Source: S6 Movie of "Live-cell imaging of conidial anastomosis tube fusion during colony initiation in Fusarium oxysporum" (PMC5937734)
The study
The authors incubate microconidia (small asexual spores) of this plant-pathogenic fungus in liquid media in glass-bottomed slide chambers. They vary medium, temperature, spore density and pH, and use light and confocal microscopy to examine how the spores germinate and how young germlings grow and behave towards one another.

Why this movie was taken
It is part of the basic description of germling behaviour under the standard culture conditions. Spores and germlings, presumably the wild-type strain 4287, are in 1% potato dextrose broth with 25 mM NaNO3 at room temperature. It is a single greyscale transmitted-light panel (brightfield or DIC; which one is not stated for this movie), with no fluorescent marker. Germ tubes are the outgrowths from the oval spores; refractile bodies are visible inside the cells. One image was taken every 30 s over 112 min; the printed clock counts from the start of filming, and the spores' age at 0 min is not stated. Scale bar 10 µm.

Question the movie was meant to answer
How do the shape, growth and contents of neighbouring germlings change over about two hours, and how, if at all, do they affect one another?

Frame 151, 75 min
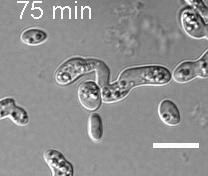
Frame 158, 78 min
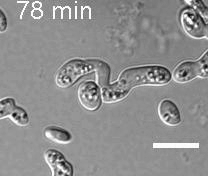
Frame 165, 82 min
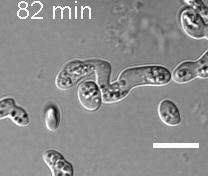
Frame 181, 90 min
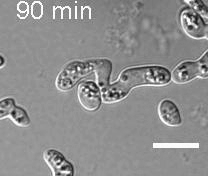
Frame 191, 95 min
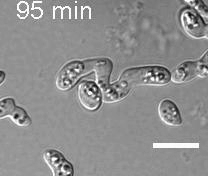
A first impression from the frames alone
Outward growth restarts at the junction's elbow after a pause, perhaps making a branched germ tube. Seen: the elbow is nearly still from about 60 to 72 min, then its bevelled outer corner fills out and advances about 2 µm by 112 min while the inner angle stays nearly fixed. The neck between the dent and elbow also lengthens. Inference: polarised secretion is reactivated at or near the original apex after fusion, so the joined pair could resume vegetative growth from its junction. Turgor-driven swelling of a weakened wall is the main alternative.

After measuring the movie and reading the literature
One paused germ tube tip grows after fusion
In one joined pair of young fungal cells, the stalled outer corner where one cell's growing tip used to be starts pushing outward 12-20 minutes after the reported joining, and advances nearly 2 micrometres in one direction by the end of the film.

What is missing comes first. No marker shows secretion, the film ends before a tube forms, growth of this tip before fusion could not be measured, and there is one pair. In S10 a comparable fused tip shows no visible extension in about two hours, so no general rule follows.

Two Fusarium germlings join by a short bridge. A peg from the right germling meets the left germling's tip on its lower flank, leaving a small notch between peg and tip. The outer corner of the elbow is therefore the left germling's original apex region.

The reported growth is real in this pair. The corner's edge at 15-60 degrees is still within 0.03 µm until about 66-76 min, depending on angle, then advances 1.85 µm along the diagonal, a small part of which may be a focus step at frame 191. Sector area rises from 8.7 to 16.4 µm2, and raw and corrected frames agree. The pause is not perfect: nearby edges creep and area rises at 0.05 µm2/min, before jumping to 0.27.

The growth is directional. Its fastest point moves from 25 to 70 degrees while the right face stops, at 0.05-0.11 µm/min. A turning tip fits this better than swelling of a soft wall. The corner is free of bright droplets at onset, though dark bodies enter later. I infer polarised tip growth, about 75% likely. The left cell pivots as growth begins, but its earlier outline never reached beyond 3.37 µm in the tracked sector, against 4.46 µm at the end.

What set the timing is untested. The authors put continuity at 54-54.5 min, 12-20 min before onset at most angles. But both unfused cells with a measurable tip also speed up, so a general rise in growth explains the timing at least as well as release by fusion. Edge controls on other cells were mixed and are weak.

Among five other movies, none proves the sequence; S12 has one possible likeness.

The paper's text stops at fusion and organelle exchange, and Fig 7F shows the enlarged corner without comment. In Neurospora, germ tube extension arrests during CAT fusion, a SPA-2 cluster reappears at the tip, and extension resumes after continuity (PMC3265482). This is a probable single Fusarium example of that. A new axis beside the seam is not excluded but unlikely.

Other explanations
1. Turgor swelling of a weakened wall, about 15%. For: no marker, broad corner about a tube's width. Against: the fastest point moves steadily from 25 to 70 deg and the right face stops while the top continues.
2. General speed-up of growth in the field, unrelated to fusion, about 45% as the cause of the timing (compatible with tip growth). For: 2 of 2 unfused cells with a visible tip also speed up: the lower-left germling (about 0.01 to 0.05 µm/min) and a nearby spore that begins to point (+0.7 µm at 320 deg, frames 140-220). Against: the lower-left tip speeds up gradually from about frame 115.
3. Pivot or displacement of the left cell as the whole cause, under 5%.
4. Drift, focus or splice artefact as the whole cause, under 2%.
5. A new site beside the old apex rather than the old apex itself, about 12%: the first movement is on the right flank between old apex and notch.

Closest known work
Nearest: PMC3265482 (opened), Neurospora crassa. Germ tube extension transiently arrests during CAT fusion; once cytoplasm is continuous a SPA-2 cluster forms at the germ tube tip and polarised extension resumes (Fig 2C-D, Movie S3). Same: near-pause during fusion, tip growth after. Different: another species, with a polarity marker; here the tip lies at the elbow and starts 12-20 min after stated fusion. Left as new: a single unmarked Fusarium example with timing and direction.
PMC3271119 (opened), Colletotrichum lindemuthianum: fused conidia often form germ tubes, one from the base of a conidium; not at the junction.
PMC8139932 (opened), Verticillium dahliae: CATs can emerge from germ tube tips; no junction regrowth in passages read.
PMC6455062 (opened), review: nothing on this in passages read.
PMC5937734 (opened): the source.
PMC8780837 (not opened; seen in search): F. oxysporum fusion and calcium.

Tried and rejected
Drift, focus steps and duplicate frames: do not explain the change. Pivoting of the left germling: real but insufficient. Chord length before fusion: spoiled by halo and bending. Control edges on other cells were mixed: right germling at 20 and 300 deg and lower spore at 200 deg stay within about 0.2 µm from frame 95 (lower spore from 120), but right germling at 60 deg falls 0.4-0.5 µm, lower spore at 240 deg jumps 0.7 µm between frames 120 and 140, and neighbour spore at 200 deg falls 0.7 µm. These look like the tracker changing edges, which I did not prove, so the controls are weak evidence that other outlines are still. My first draft said all stayed within 0.3 µm; that was wrong.

